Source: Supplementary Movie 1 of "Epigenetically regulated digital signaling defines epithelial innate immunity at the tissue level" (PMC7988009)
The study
The authors use live imaging of single cells to ask how epithelial tissues measure innate immune signals, following signalling by the transcription factor NF-κB and the gene expression it drives.

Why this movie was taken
It is part of the basic description of the reporter line, a clone of MCF10A (chromosomally normal human mammary epithelial cells) grown as a monolayer. Grey is p65-mRuby, a tagged NF-κB subunit; its nuclear/cytoplasmic ratio is the signalling readout. Green is Venus-PEST, made from a synthetic promoter with 7 NF-κB binding sites; its brightness is the gene expression readout. The line also carries a nuclear marker (H2B-iRFP), not listed among the colours shown. Cells were imaged for 50 min as a baseline, then given 100 ng/ml TNFα. Single panel, widefield, 20x objective, 97 frames. The printed clock runs 00:00 to 14:24, apparently h:min (about 9 min per frame), though the methods give 5 min as the usual interval, so timing is not certain. Scale bar 100 µm.

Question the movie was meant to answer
Do p65 location and Venus brightness change after TNFα, and if so when, and in which cells?

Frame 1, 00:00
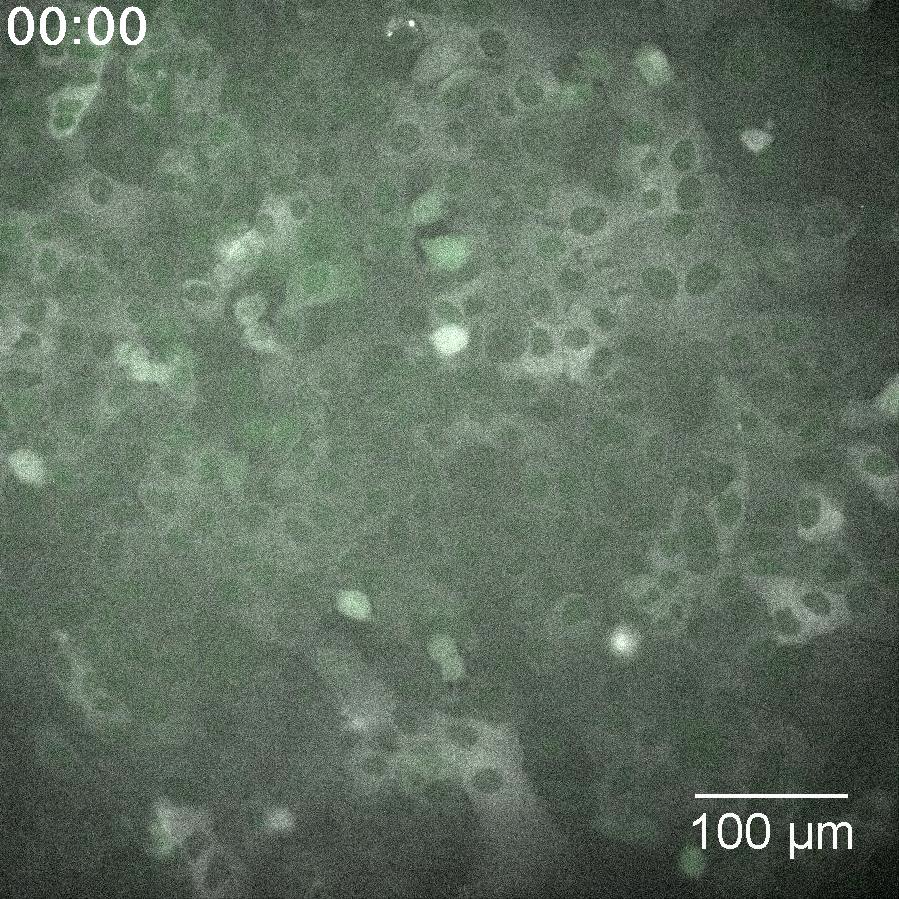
These mammary epithelial cells hold NF-κB in a resting state: p65-mRuby is mostly cytoplasmic, and wherever single cells can be resolved their nuclei stand out as dark ovals inside a brighter rim. From other work, IκB proteins mask p65's nuclear localisation signal and promote its export, keeping it out of the nucleus. TNFα binding to TNFR1 activates the IKK complex, IκBα is phosphorylated and degraded, and p65 enters the nucleus within tens of minutes. There it drives target genes, including IκBα itself, which returns p65 to the cytoplasm. Venus-PEST, driven by seven NF-κB sites, should lag behind p65 entry because it must be transcribed, translated and matured, while its PEST sequence speeds its turnover so that brightness can also fall.

Before TNFα, Venus is low in most of the monolayer, but scattered cells already carry a modest signal, probably from basal or earlier NF-κB activity. p65-mRuby abundance also differs between neighbours despite the clonal origin, which is why the nuclear/cytoplasmic ratio is a better readout than raw intensity. A few compact, rounded cells are bright in both signals; they may be dividing, dying or extruding, and their thickness alone would raise widefield brightness, so they are weak evidence of activation.

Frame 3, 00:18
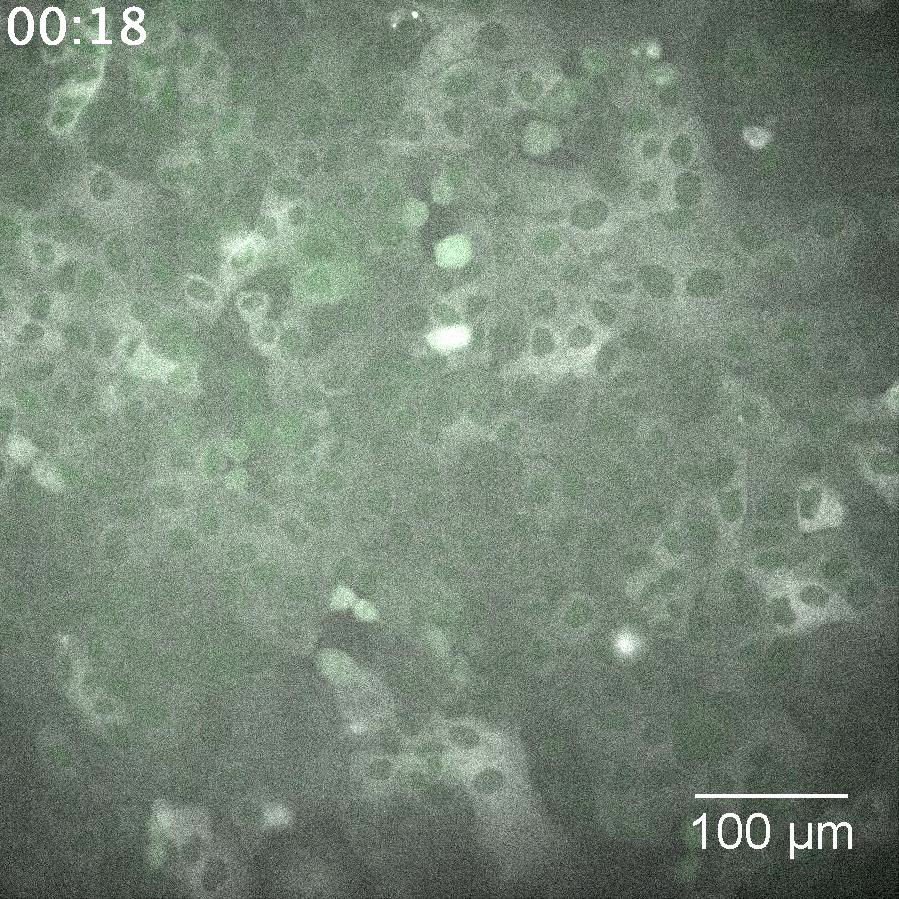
The monolayer is still proliferating while NF-κB rests. Across the epithelium, flattened cells keep p65-mRuby out of their nuclei, as expected within the stated baseline, before TNFα. Nuclear outlines look crisper and the field slightly brighter everywhere, which fits a small focus or exposure shift better than Venus induction.

What changes is the cell cycle: several compact bright cells have each split into a touching or closely spaced pair. One pair near the lower middle, already elongated at the start, has separated and dimmed as the daughters apparently flattened. Next to one new pair, a polygonal Venus-positive cell has rounded up, probably entering mitosis. So many of the rounded cells I left open earlier are dividing rather than dying or extruding. Rounding concentrates both fluorophores in the light path, and mitotic nuclear envelope breakdown would let p65 mix through the cell, so their whole-cell brightness is not evidence of NF-κB activation.

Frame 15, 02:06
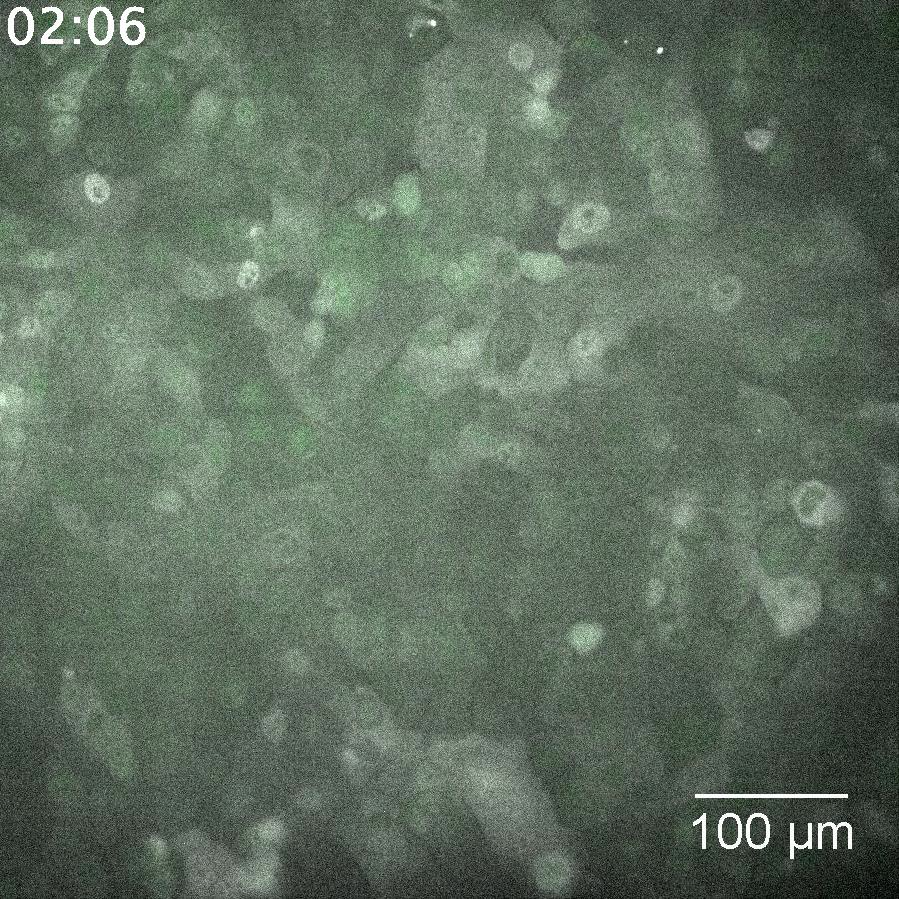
The epithelium has gone through a nearly synchronous first pulse of NF-κB signalling. At 00:54, minutes after the stated addition, nuclei are still mostly darker than their cytoplasm. One frame later, at 01:03, p65-mRuby fills essentially every resolvable nucleus, sparing dark spots that are probably nucleoli. Nuclear p65 peaks at 01:12. This fits TNFα reaching all cells together and IκBα being degraded within about a quarter of an hour. The printed clock puts entry soon after the stated addition at 50 min, whereas 5-min frames would put it earlier, so the clock looks trustworthy.

Exit is slower than entry. Nuclear excess already falls by 01:21, is half its peak at about 01:35, and by 02:06 p65 is near-even or cytoplasmic in most cells, probably because newly made IκBα binds p65 and carries it out. A minority still have bright nuclei, such as the isolated cell at upper left, so termination varies even within a clone.

Venus is only starting to move: it is flat through 01:39 and about 5% above baseline by 02:06, in patches rather than everywhere, consistent with the delay of reporter synthesis and maturation. Cells also continue to round and divide, and those bright bodies still do not report activation.

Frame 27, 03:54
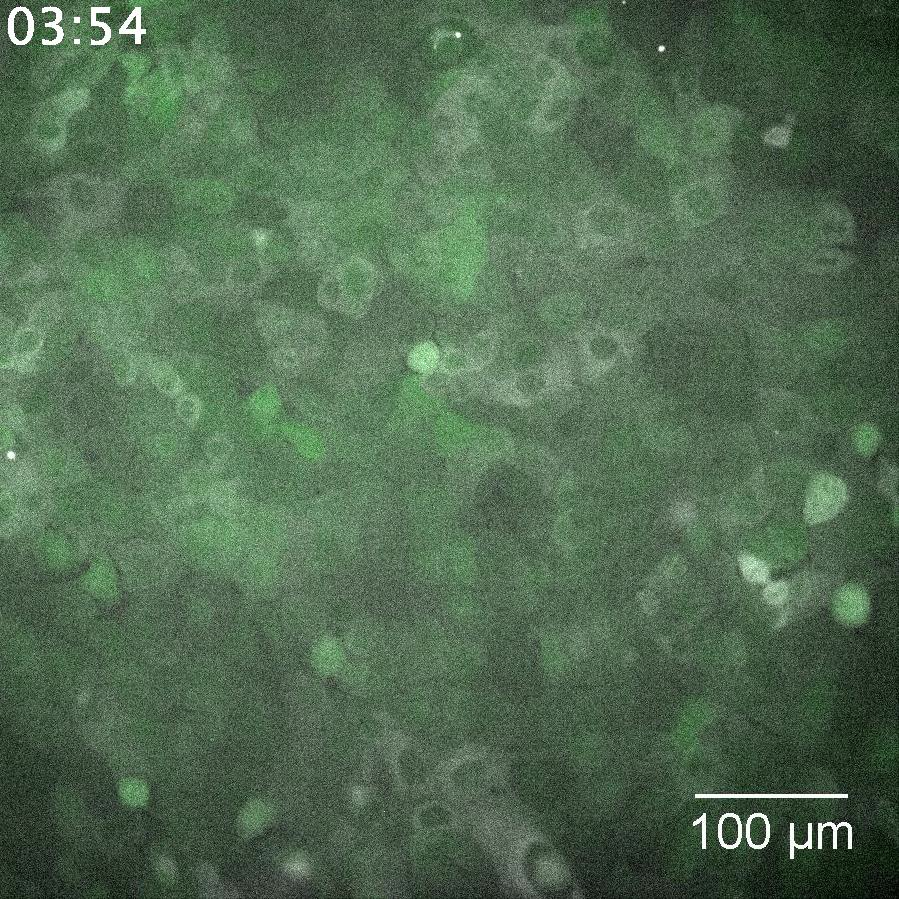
The epithelium has ended its first NF-κB pulse and is now expressing the product. By 02:24 to 02:42 p65-mRuby has left most resolvable nuclei. The isolated upper-left cell is slower: its nucleus is still slightly bright at 02:42, roughly even with the cytoplasm around 03:00 to 03:18, and dark by 03:54, so it was slow to terminate rather than locked on. There is no synchronous second entry, probably because resynthesised IκBα now balances the continuing TNFα signal.

Venus begins to rise broadly around 02:24, about an hour and a half after TNFα. It is about a third above baseline by 03:00 and three quarters above by 03:54. The rise therefore starts as p65 finishes leaving and continues while p65 is mostly cytoplasmic, as expected if transcripts made during the pulse are still being translated and Venus is maturing, though low residual nuclear p65 could contribute. Output is uneven: some flat cells brighten strongly, while a p65-rich cluster right of centre gains only about as much as the average cell. It looks greyer because its p65 is bright. More p65 has not brought more Venus there.

Division continues: at right, an elongated p65-bright cell rounds up by 03:36 and is a pair by 03:54. Flat cells therefore remain the safer evidence of induction.

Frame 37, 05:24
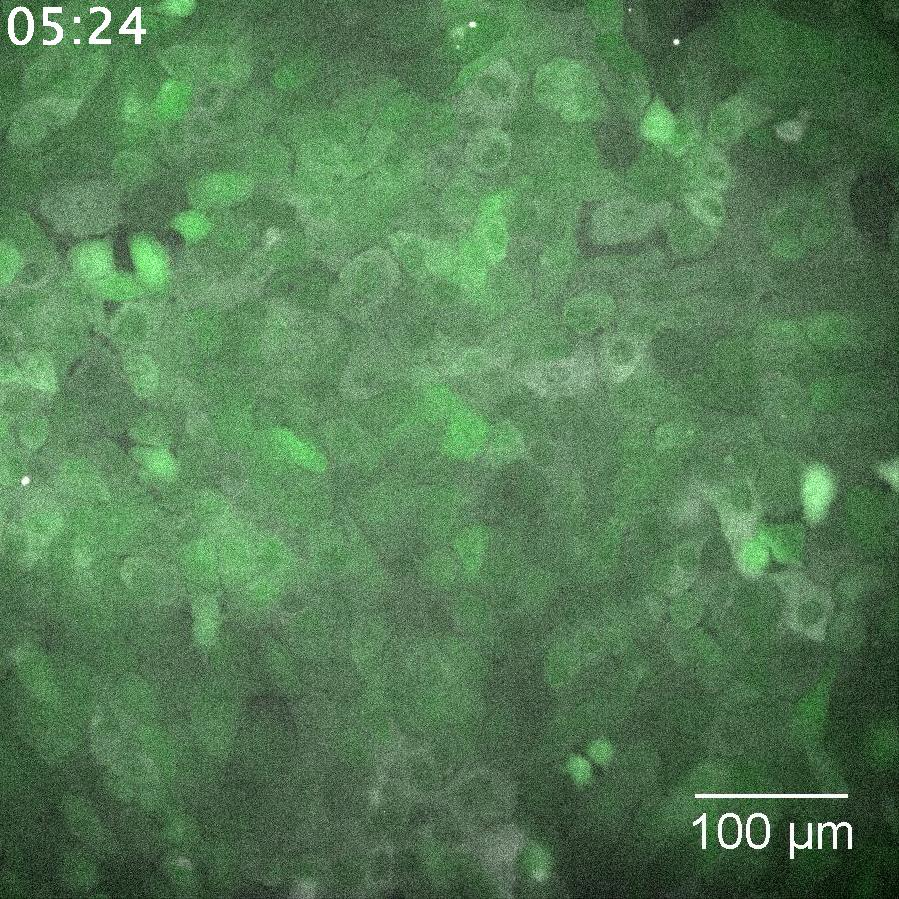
The epithelium is accumulating NF-κB-driven product faster than before, about 4.5 h after TNFα. Venus climbs about 50% across the monolayer from 03:54 to 05:24, so synthesis and maturation clearly outpace its PEST-driven loss. p65-mRuby shows no second synchronous entry: many nuclei remain dark inside p65 rims. The isolated upper-left cell hints at weak, asynchronous return. Its nucleus is dark through 04:30, then p65 itself becomes nearly even across the cell from 04:48, while nearby nuclei stay dark. Such shallow re-entry could help sustain transcription, although a change in cell shape could also blur the contrast.

Expression remains uneven. The p65-rich cluster right of centre holds about the average amount of Venus beside brighter neighbours, so its high p65 abundance is still not matched by high output.

Proliferation continues: a cell at upper right has split by 04:57, and a rounded cell at lower right is a pair by 05:24. At upper left, two adjacent Venus-bright cells round up and open a dark cleft between them from 05:06 to 05:24. Their sudden brightening probably reflects thickening rather than new expression. Mitotic rounding is the likeliest cause, with TNFα-loosened adhesion a weaker alternative.

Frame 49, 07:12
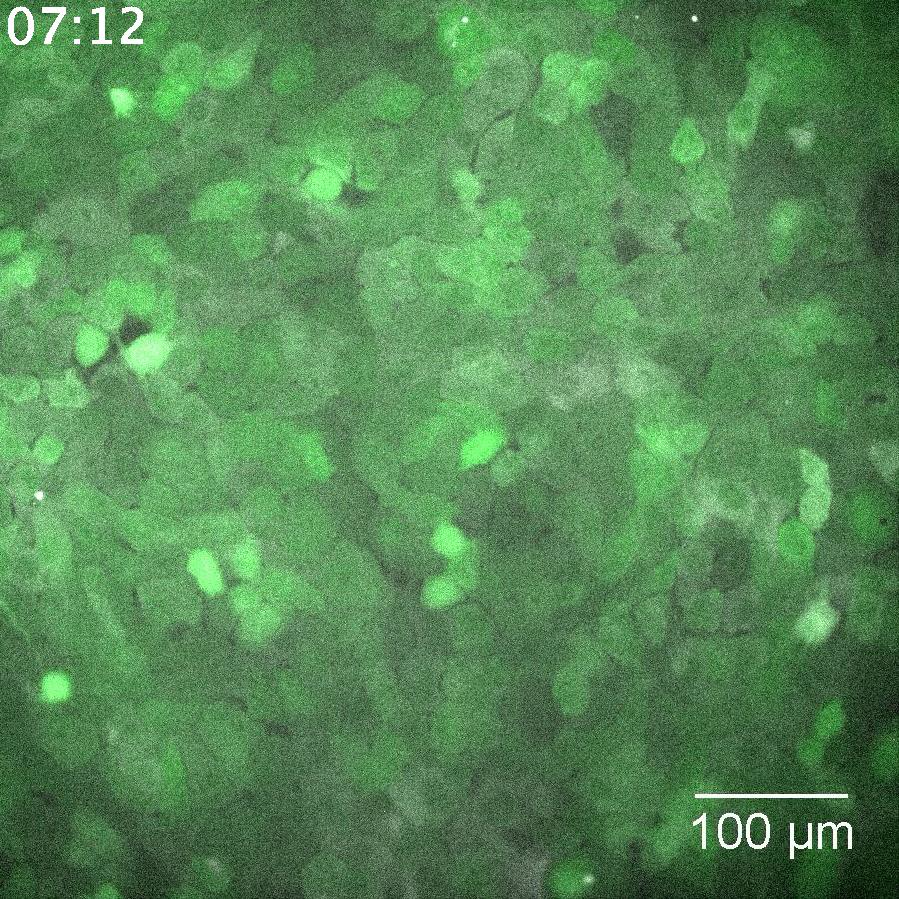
The epithelium is still making NF-κB-driven product more than six hours after TNFα. Venus rises by almost a third from 05:24 to 07:12, slightly more slowly than before and far from a plateau. Because PEST speeds Venus loss, this climb probably needs continued transcription or lasting mRNA. p65-mRuby shows no synchronous re-entry: bright nuclei like those of the first pulse do not reappear, though weak asynchronous return cannot be excluded. In the isolated upper-left cell p65 stays nearly even between nucleus and cytoplasm. The p65-rich cluster right of centre holds average Venus or slightly more.

Proliferation dominates the local changes. At upper left, both cells beside the cleft split by 05:51, and their daughters spread and close most of it by 06:09. A neighbour then rounds by 06:27 and is a pair by 06:54, while two more round around a new gap by 07:12, so these gaps come from mitotic rounding. In the lower-left Venus-positive patch, adjacent cells round together by 06:36; one is a pair by 06:54, and the other elongates by 07:12. They may be sisters sharing cell-cycle timing. At right, a rounded cell becomes a pair by 06:00, and its flattening daughters regain darker nuclei, consistent with rebuilt nuclear envelopes and renewed p65 exclusion.

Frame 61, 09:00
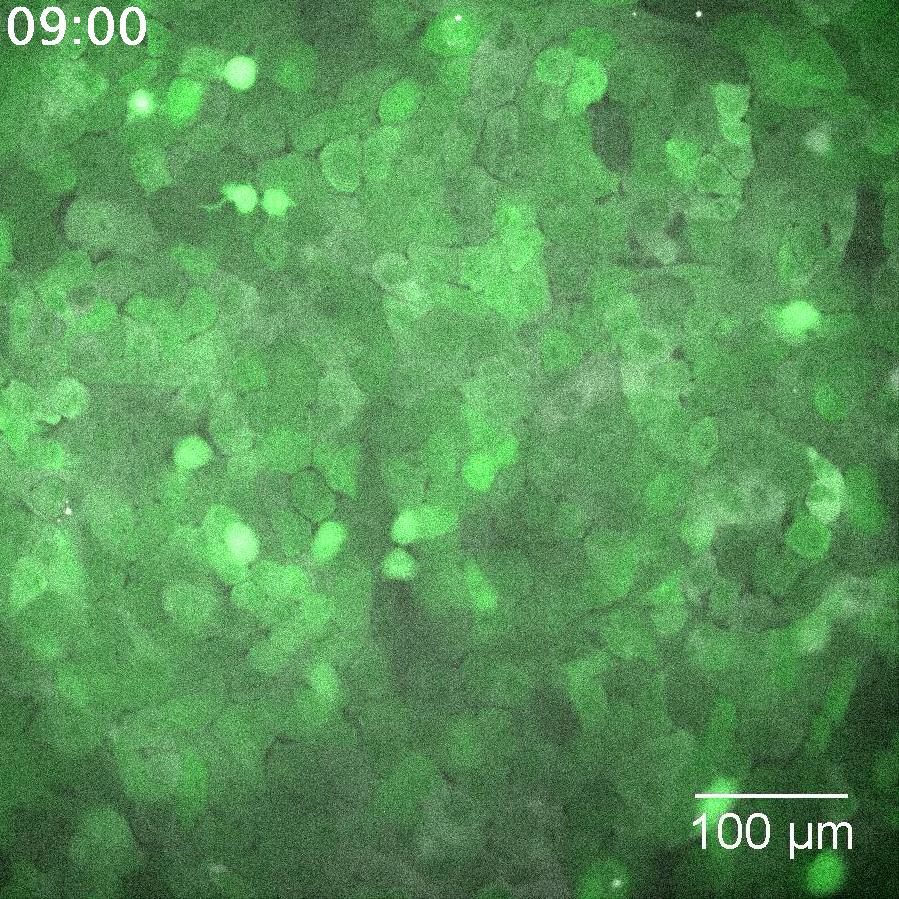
The epithelium is still sustaining NF-κB-driven expression about eight hours after TNFα. Venus rises by almost a fifth across flat cells, so production still exceeds PEST-driven loss, but the climb is slowing. p65-mRuby shows no synchronous re-entry: where nuclei remain resolvable, many are still darker than their rims. The p65-rich cluster right of centre carries about average Venus, so p65 abundance and reporter output remain uncoupled there.

Division is now the fastest process. In the lower-left Venus-positive patch, two neighbours round up by 07:48; one is a pair by 08:06 and the other by 08:24, and the daughters flatten back into the patch by 09:00. Their brightness falls back within tens of minutes as they spread, probably because the cells thin rather than because Venus is degraded. New pairs also stand at upper left, with a thin process probably left as a retraction fibre, and near the centre.

At upper left, one of the cells beside the new gap divides around 07:30 and another by 08:15. The gap closes by 08:24 as the daughters spread, which supports temporary mitotic rounding over lasting loss of adhesion.

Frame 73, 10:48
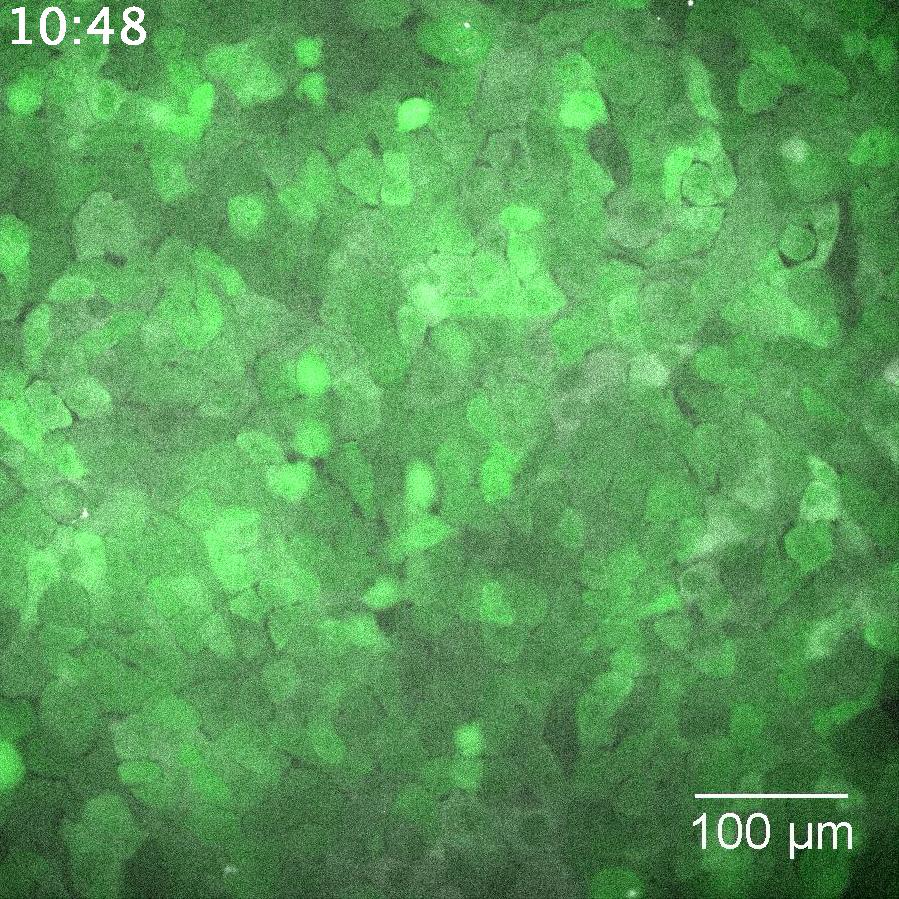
The epithelium is still sustaining NF-κB output nearly ten hours after TNFα. Venus gains about another 14% and nowhere declines tissue-wide, so synthesis still exceeds its PEST-driven loss. p65-mRuby shows no synchronous re-entry: dark nuclei persist inside the rims of p65-rich cells, though weak asynchronous activity remains possible in cells with little p65 contrast. The p65-rich cluster right of centre has now fallen about a tenth below average in Venus by 10:48, a small deficit.

Cells keep dividing during this prolonged response. In the left-centre region, one rounded cell becomes a pair by 09:27; a neighbour below rounds by 09:18, is a pair by 09:54 and has largely flattened by 10:12. Another, rounded at 10:12, has split by 10:48. Their daughters fade towards neighbouring brightness as they spread, again favouring thickness over promoter bursts.

At upper right, two rounded cells become outlined by dark gaps and partly encircled by crescent-shaped neighbours. This may be early cell-in-cell engulfment (entosis). In other epithelia that is typically triggered by loss of matrix adhesion, with mitosis an alternative trigger (PMC5505699), and overlap or extrusion could look the same in widefield.

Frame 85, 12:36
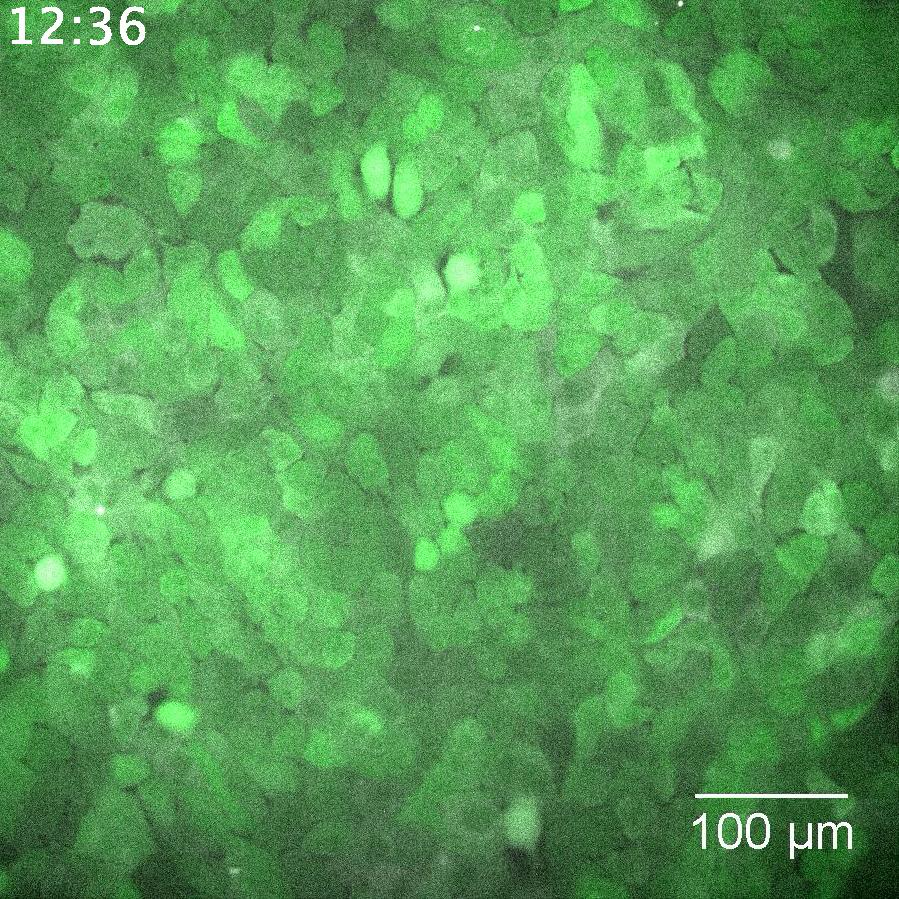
The epithelium is holding its NF-κB output nearly twelve hours after TNFα, and Venus is approaching a plateau, gaining only about 5% since 10:48. Since PEST keeps removing the reporter, the flat cells are probably still making it at close to the rate they lose it. No synchronous p65-mRuby re-entry is visible, and many p65-rich cells keep dark nuclei. The isolated upper-left cell, whose p65 had been nearly even, shows a darker nucleus again by 11:42, as expected if p65 moves in and out weakly and out of step with its neighbours. The p65-rich cluster right of centre stays about a tenth below average in Venus.

Division continues inside the Venus-bright patch above centre. Several neighbours round up between 11:24 and 11:42; two are pairs by 11:51 and a third by 12:09, and most have spread by 12:18; another rounds by 12:36. Right of centre, a cell rounded at 11:42 has split by 12:18 and is spreading by 12:36. High NF-κB output therefore does not prevent mitosis.

The possible entosis at upper right has not progressed. The rightmost cell is most fully ringed at 11:06 to 11:24, but by 12:36 neither rounded cell is clearly enclosed and the encircling gaps have largely closed. Overlap or temporary rounding now seems likelier.

